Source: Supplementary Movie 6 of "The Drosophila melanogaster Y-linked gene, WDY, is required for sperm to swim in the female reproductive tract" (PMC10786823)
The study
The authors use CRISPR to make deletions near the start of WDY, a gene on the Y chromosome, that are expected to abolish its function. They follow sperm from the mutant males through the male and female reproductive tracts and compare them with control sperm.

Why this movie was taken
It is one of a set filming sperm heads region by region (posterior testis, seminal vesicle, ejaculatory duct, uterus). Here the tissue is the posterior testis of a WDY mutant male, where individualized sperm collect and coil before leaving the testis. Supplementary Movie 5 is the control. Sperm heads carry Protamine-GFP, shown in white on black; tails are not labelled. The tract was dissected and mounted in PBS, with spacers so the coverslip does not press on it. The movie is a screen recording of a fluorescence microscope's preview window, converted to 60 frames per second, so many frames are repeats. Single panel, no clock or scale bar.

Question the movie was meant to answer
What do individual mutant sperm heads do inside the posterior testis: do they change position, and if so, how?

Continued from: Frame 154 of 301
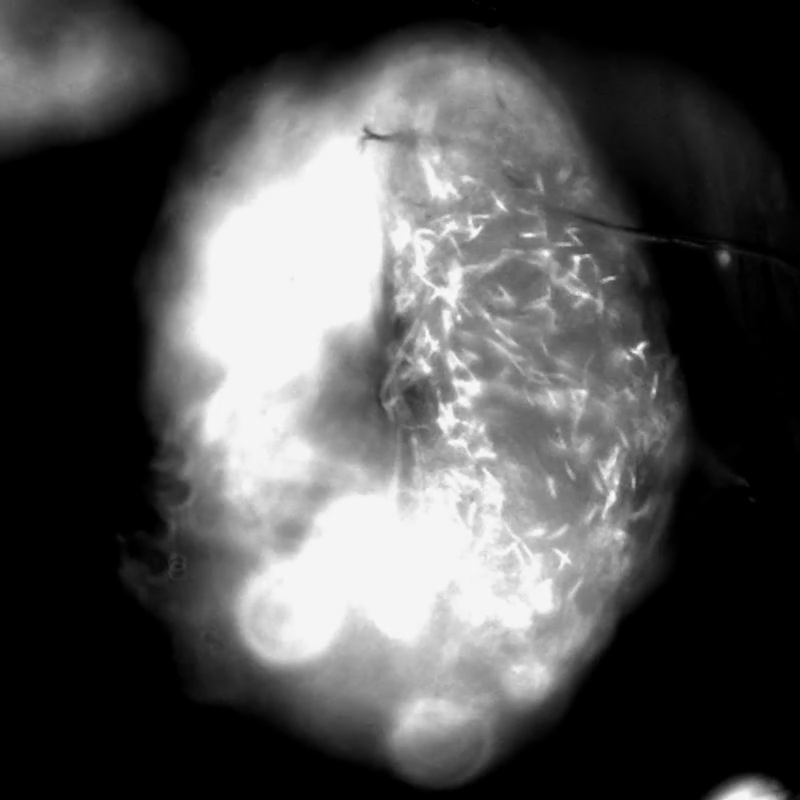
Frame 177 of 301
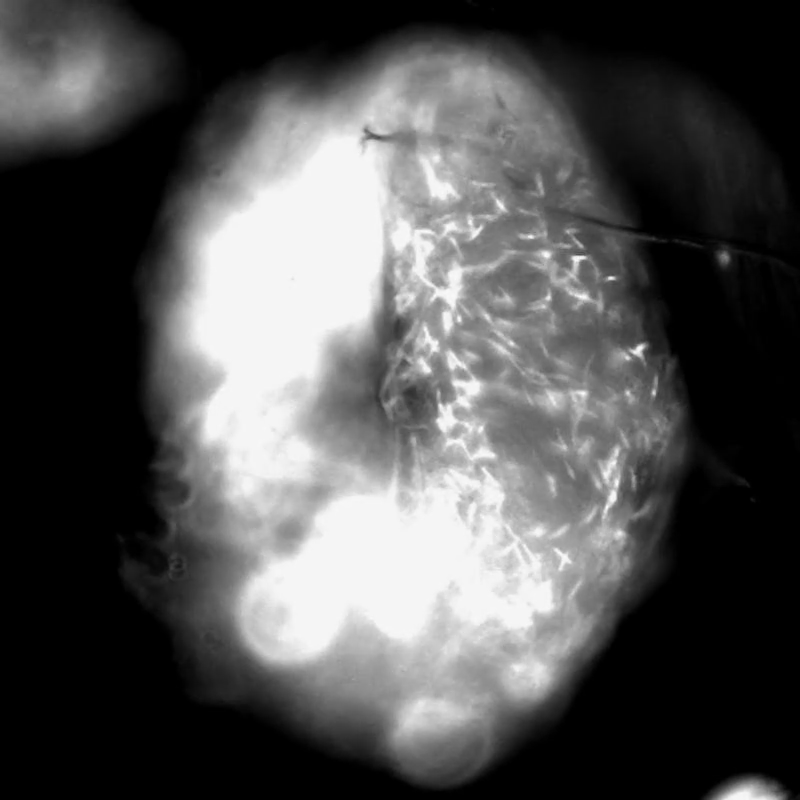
A few mutant sperm heads just below the dark thread keep moving over about 0.4 s. The freed needle tilts until it looks shorter and brighter, as expected when a rod-shaped nucleus turns toward the viewing axis and its Protamine-GFP overlaps in a smaller area. The outer limb separates from the arch, so only a short bright bar is left at the top, and the slanting needle above slides down toward it. Among the scattered heads, a short rod descends and meets a piece of the former curve. The cross near the testis edge and most of the crowded strand change little, so activity is patchy.

The testis is nearly stationary, so these movements are not carried by the tissue. The separate, out-of-focus tissue beside it brightens and its margin advances, as it also did around frames 44 and 115. That recurrence, a little over a second apart, suggests rhythmic contraction, probably of a muscle-coated part of the reproductive tract, but its identity cannot be told here.

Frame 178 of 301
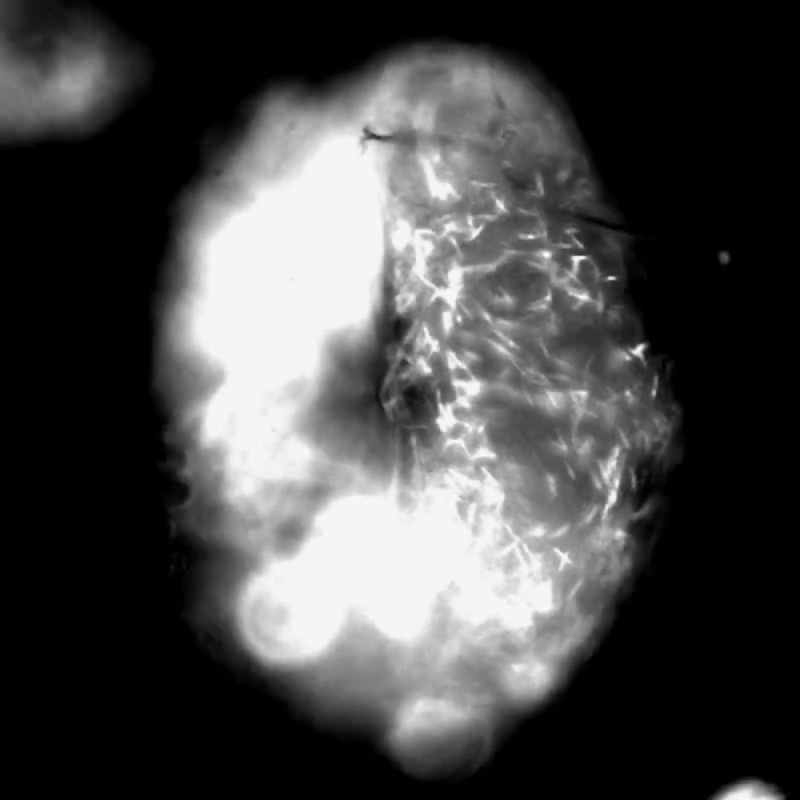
This step shows no biological change. The dim testis rim, the thread outside it and the faint margin of the separate tissue disappear together because the display has again cut off the weakest signal, as at frame 3. Bright heads, including the tilted needle and bar below the dark thread and the cross near the testis edge, look the same, since no new camera image has arrived to show them moving.

The cut-off should not be confused with the swelling of the separate tissue over the preceding 0.4 s. That built up gradually at a constant display setting and had happened before, so it remains likely to be real movement. Loss of its margin in a single step is not a relaxation. The evidence for active sperm tails is neither helped nor harmed.

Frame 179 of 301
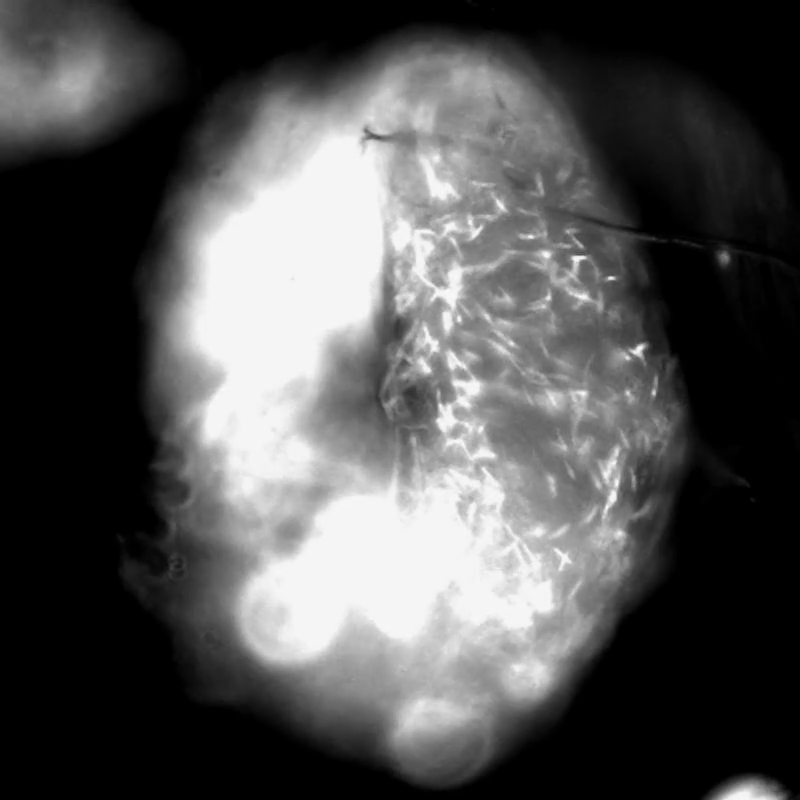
The testis did not swell or relax here: its dim rim, the thread outside it, the haze beside it and the margin of the separate tissue all return in one step as the display is restored, while the rounded masses stay put. The recording has gone back to the camera image shown before the cut-off, so it cannot test whether any mutant head moved. The separate tissue reappears just as bright and extended as before, which confirms that its swelling was not produced by the display.

With weak signal restored, a ragged fringe with small ring-like outlines shows along the testis margin away from the scattered heads. It is probably loose sheath or adhering tissue from dissection, too faint to be Protamine-GFP nuclei. The evidence for tail activity is unchanged, since it rests on bright heads changing place and angle over longer intervals.

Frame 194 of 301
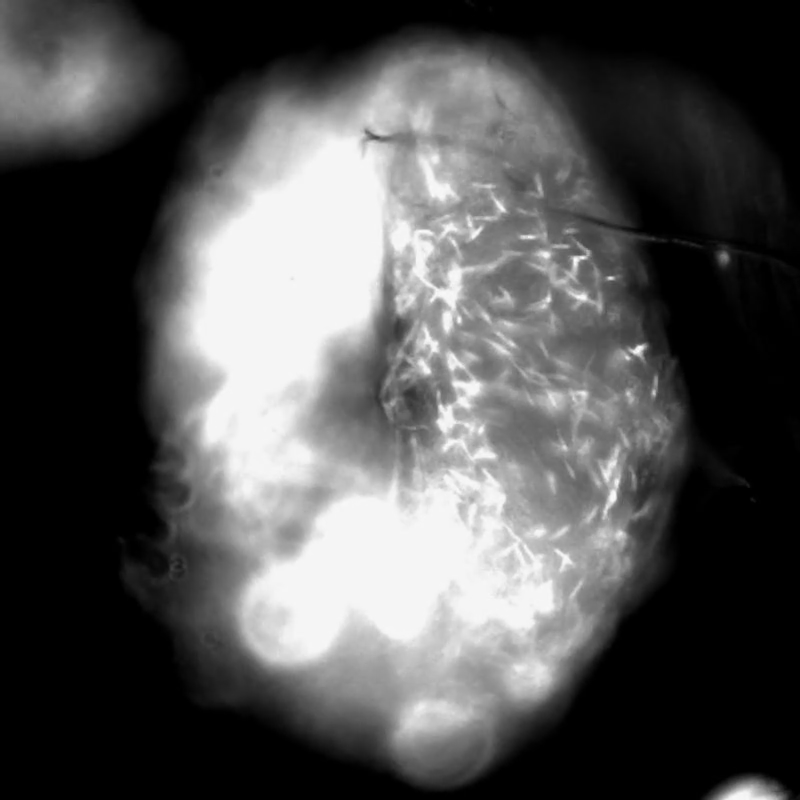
A second mutant head arrives at the arch below the dark thread over this quarter of a second: the slanting needle that had been sliding down from above reaches the end of the bright bar and joins it as an angled hook. The bar has not simply loosened; a different head has moved up against it. The flattened needle nearby barely changes. The cross near the testis edge skews as its arms change angle, and a small head brightens inside the dim oval among the scattered heads, probably by tilting or rising into focus.

One head left the top of the arch and another now takes up a place beside it, so successive sperm seem to pass through the same spot. Bending of their own tails would do this, and so could neighbouring tails sliding past. The testis swings back by less than a tenth of a head length and the separate tissue swells further, but shared motion of that size cannot bring one needle to another. The crowded strand is almost unchanged.

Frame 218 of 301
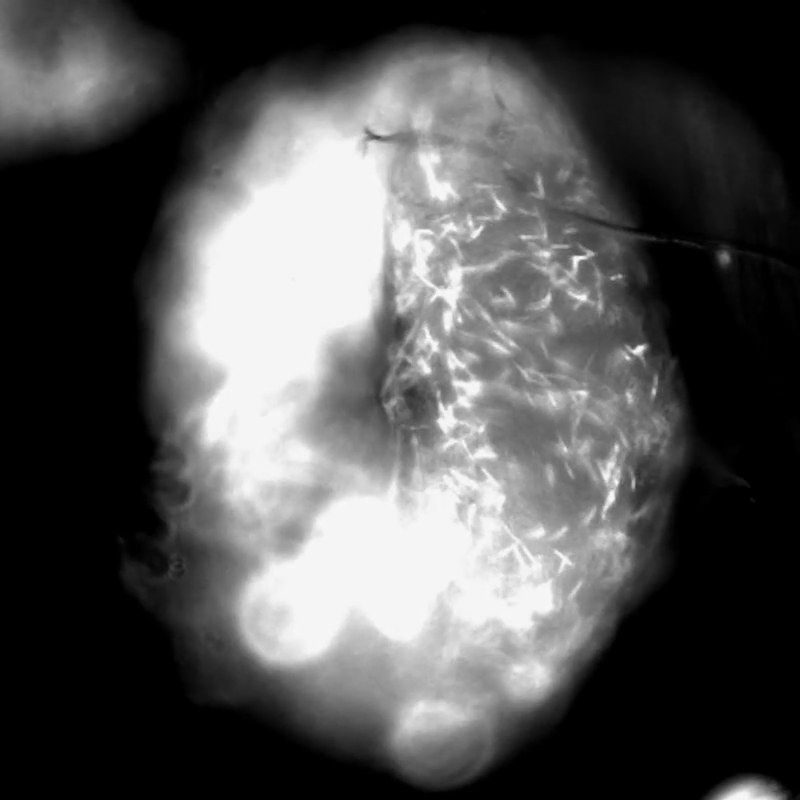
Mutant sperm heads keep moving along separate paths over this 0.4 s. The short needle freed from the star advances again, away from the arch, by roughly a quarter of a head length, and becomes fainter and longer as it tilts back toward the focal plane. The needle that joined the bar pushes further across its end, making a wedge, while the former outer limb of the arch now lies apart from it. Near the testis edge, the tip of a thin needle begins to emerge from the cross. The small head inside the dim oval brightens into a clearer hook.

These heads progress in different directions while the testis sways by less than a twentieth of a head length, so the forces act on individual sperm. Tail bending is the likeliest driver, though packed neighbours could drag them. The bar's change in outline reflects two heads meeting, so it is not evidence of one head rocking. The saturated mass shows only shading changes at its margin, which reveal nothing about the sperm within.

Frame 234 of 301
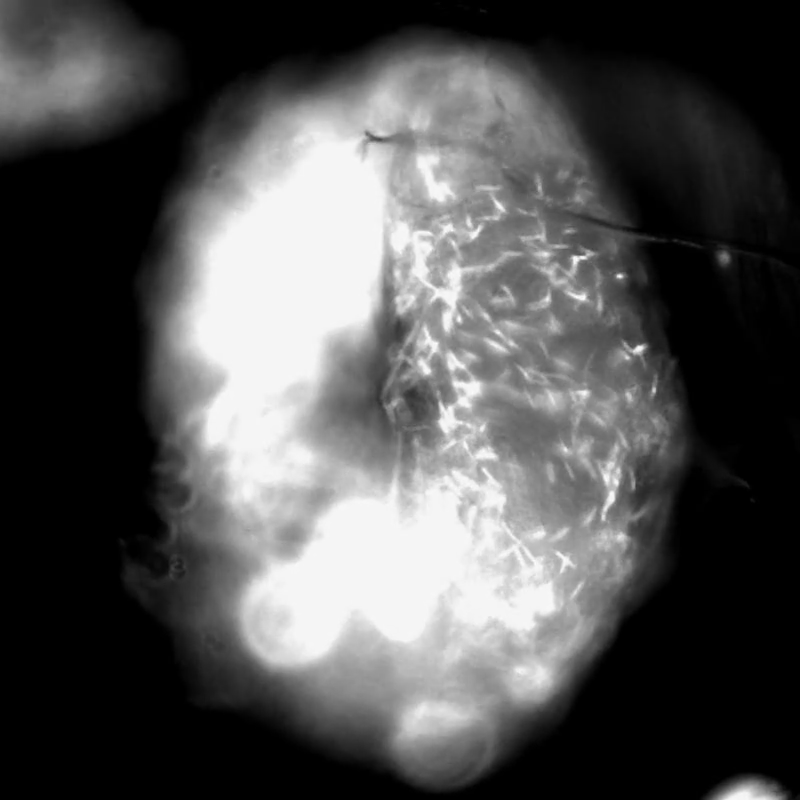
One mutant sperm head probably swings toward an end-on view while it travels. The short needle freed from the star, below the dark thread, moves outward a little more and shrinks to a compact bright spot. A rod-shaped nucleus pointing along the viewing axis would look like this, because its Protamine-GFP signal stacks into one small area. Loss of the marker would have dimmed it instead, though a change of focus or a different head rising into view cannot be ruled out.

Near the testis edge, the thin needle slides further out of the cross and its leading tip advances noticeably within this quarter of a second. Among the scattered heads, another needle draws apart from a V-shaped group. The testis sways back by about a tenth of a head length, but the heads leave their neighbours behind in different directions, so contraction does not carry them. Unseen tails bending, or packed tails pulling, are likelier. The wedge above the bar and most of the crowded strand hold their form.

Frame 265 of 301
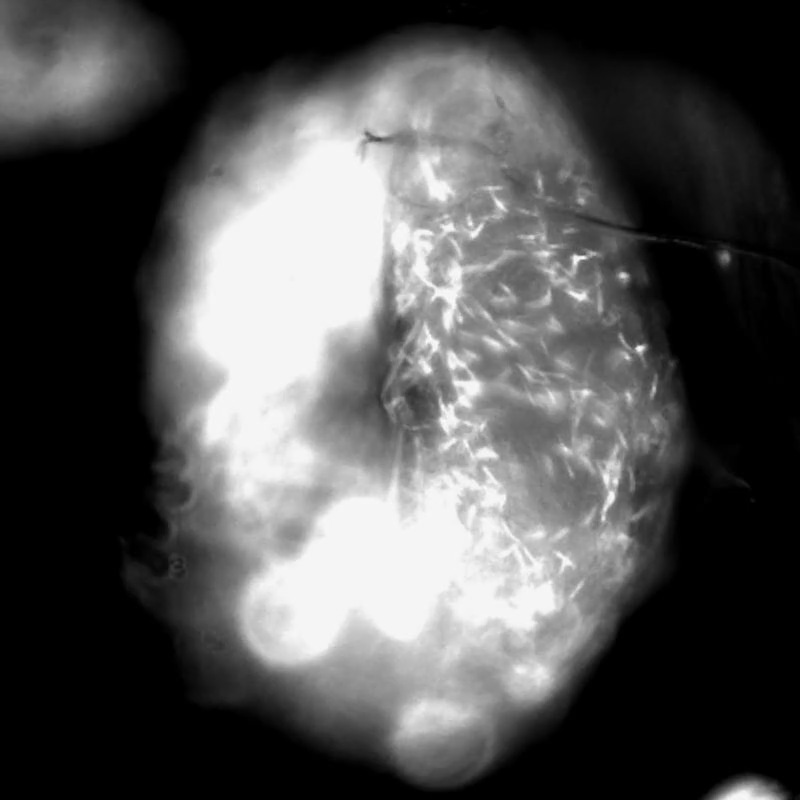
A mutant sperm head near the testis edge slides out of the group that had looked like a cross: over this half second a thin, curved needle lengthens into view and its tip advances by about half a head length, leaving a bright neighbour behind. It follows the curve of its own body, as a head drawn or pushed along its tail's track would. A sperm whose head tilted apart from another would swing about one end instead.

Below the dark thread, the end-on spot drifts a little further outward and spreads into a larger, softer disc, while the bar and wedge beside it stay about as sharp. A focus change across the whole field would have blurred both, so movement of that sperm in depth is likelier, though a different head at that site cannot be excluded. Inside the dim oval the hook flattens slightly.

The testis sways by less than a tenth of a head length in this interval. Tail bending, or tugging by packed neighbours, remains the best explanation, and some heads now clearly leave their neighbours.

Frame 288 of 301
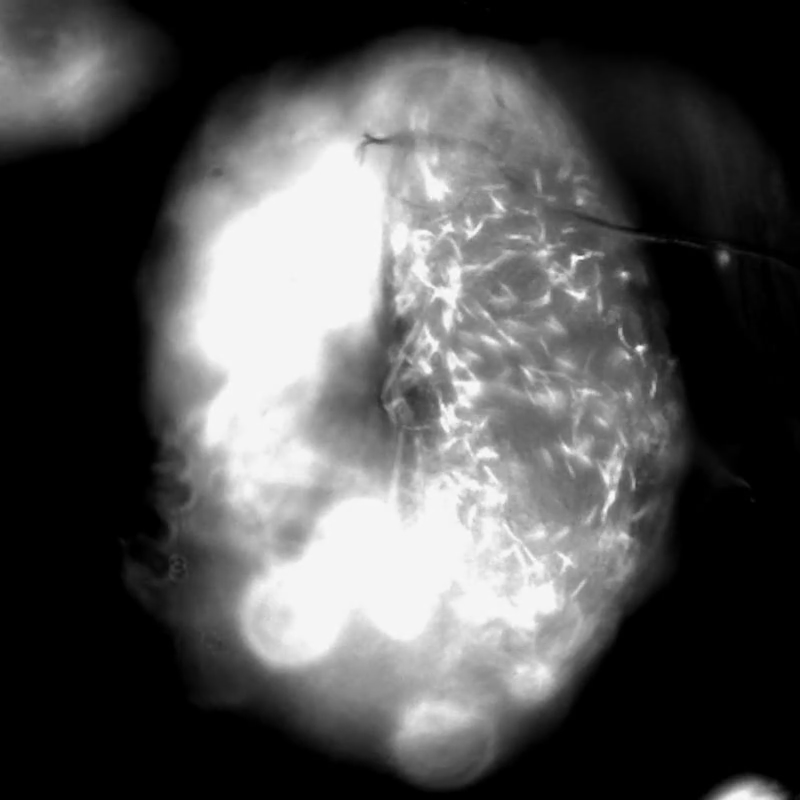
The thin mutant head near the testis edge keeps gliding over this 0.4 s: its tip advances again and its rear end is pulling clear of the bright neighbour it came from. Below the dark thread, the soft disc shrinks to a smaller, uneven spot and stays where it was, which suits a head tilting or moving back toward focus. The wedge above the bar flattens outward, and among the scattered heads the short bright piece that formed from the former curve grows into a longer bar, probably as a head tilts into the plane of focus.

The crowded strand and the hook inside the dim oval change little, so activity remains patchy. The testis swings by less than a tenth of a head length, far too little to account for the gliding head. Bending of that sperm's own flagellum is the likeliest cause, with dragging by neighbours still possible. The saturated mass alters only in shading along its upper margin, which reveals no sperm movement inside it.

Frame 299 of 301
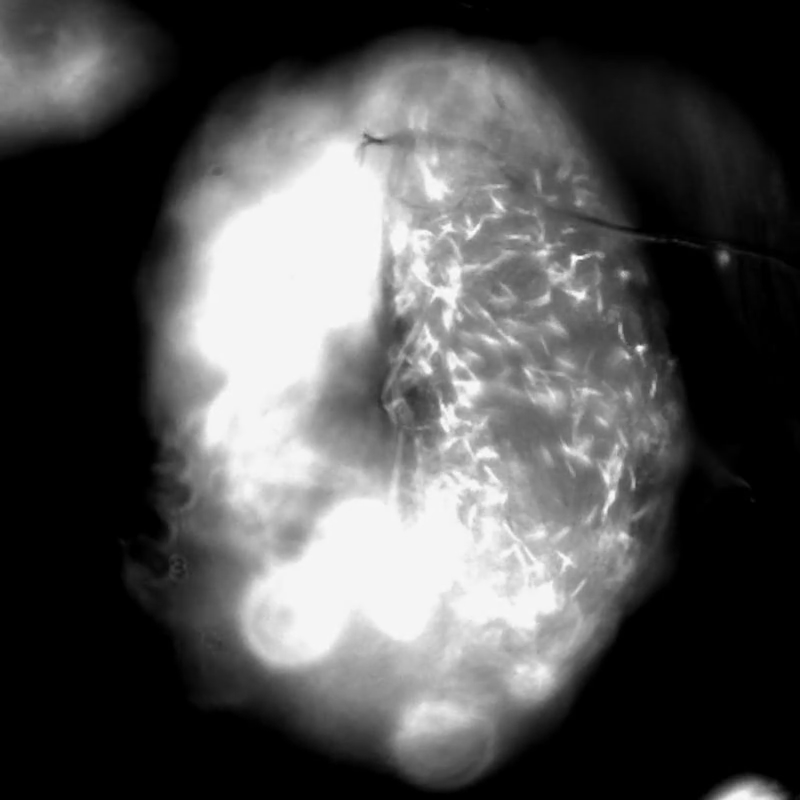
Most mutant sperm heads are quiet over this last fifth of a second, but the thin head near the testis edge still glides: its rear end withdraws further and a gap opens between it and its bright neighbour. The uneven spot below the dark thread, the flattened wedge above the bar and the crowded strand keep nearly the same places. The testis itself is almost stationary, so the gliding head moves through tissue that is not carrying it.

Over about five seconds, several WDY-mutant heads moved about a head length or a good part of one, each along its own path, while others tilted in depth and many hardly moved. Steady progress in different directions is more than passive sway can give. Bending of their flagella is the likeliest cause, so loss of WDY probably does not abolish tail movement in the testis, though dragging by active neighbours remains possible. Whether this motion is weaker than normal needs the control, since packing alone could restrain healthy sperm.

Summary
In Drosophila, dynein-driven sliding of axonemal microtubules bends the long sperm tail, which pushes, pulls or turns the head. Only heads are visible here, through Protamine-GFP, so tail activity is inferred. In this WDY mutant testis, scattered heads and a crowded strand lie beside saturated masses. If playback is real time, single heads begin to change within the first third of a second. By about 1 s an arch has opened below the dark thread and one arm projects from a star-shaped cluster. That arm comes free by about 2.2 s, glides outward about one head length in all, and seems to turn end-on near 3.9 s. Another needle slides down to the arch by about 3.2 s. From about 3.4 s a thin head glides out of a group at the testis edge, and it is still moving at the end. The testis itself sways, most strongly between about 1.6 and 2.1 s, by up to about a quarter of a head length, and partly returns. Separate tissue beside it swells about every 1.2 to 1.4 s, probably by muscle contraction. Neither shared motion can explain heads going different ways. Slow bending of individual tails is the likeliest cause.

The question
The movie answers this largely. Some mutant heads change position by gliding slowly and smoothly along curved paths, often tilting in depth, and a few leave their neighbours by about a head length. Many others, especially in the crowded strand, barely move. Frames 93 to 154 show the needle leaving the star; frames 218 to 299 show the head leaving the edge group. The camera gave only about ten new images per second, so neither a fast beat nor its absence can be read. The apparent tightening and loosening of the arch is one head leaving and another arriving, not clear rocking. In the control (Supplementary Movie 5), heads also glide and turn along curved paths. One control head followed there and the fastest mutant head moved at a similar pace, if magnification and playback are equal. The arrangement of the loose control heads changed faster overall, however: the image lost most of its resemblance to itself in about 1.2 s, against about a quarter of it in the loosest mutant area. One preparation each, thinner crowding and more tissue motion in the control prevent this from proving a motility defect. The movies support tail activity in the mutant testis, perhaps reduced overall.

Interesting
First, activity is patchy: loosely spaced heads glide while most of the crowded strand stays still. Packing may restrain tails, or sperm may differ in maturity. I am fairly sure of the pattern, unsure of its cause. Label tails (for example with Don Juan-GFP) and relate head movement to local density in mutant and control; then free the sperm into buffer.

Second, heads move along their own curved axis, as if threaded along a track set by the tail. This could be self-propulsion or dragging by active neighbours. My confidence is good for gliding and moderate for its cause. In the female tract wild-type sperm travel tail first (PMC3098850), so two-colour head and tail imaging at high speed would show whether these heads lead or trail; depleting ATP or inhibiting dynein would test for passive movement.

Third, the neighbouring tissue pulses and the testis sways, so muscle works on this preparation while the sperm move. Confidence is high for the motion, low for which organ pulses and whether it pulls the testis. Image a muscle marker together with Protamine-GFP, and relax the muscle to see whether head gliding continues.

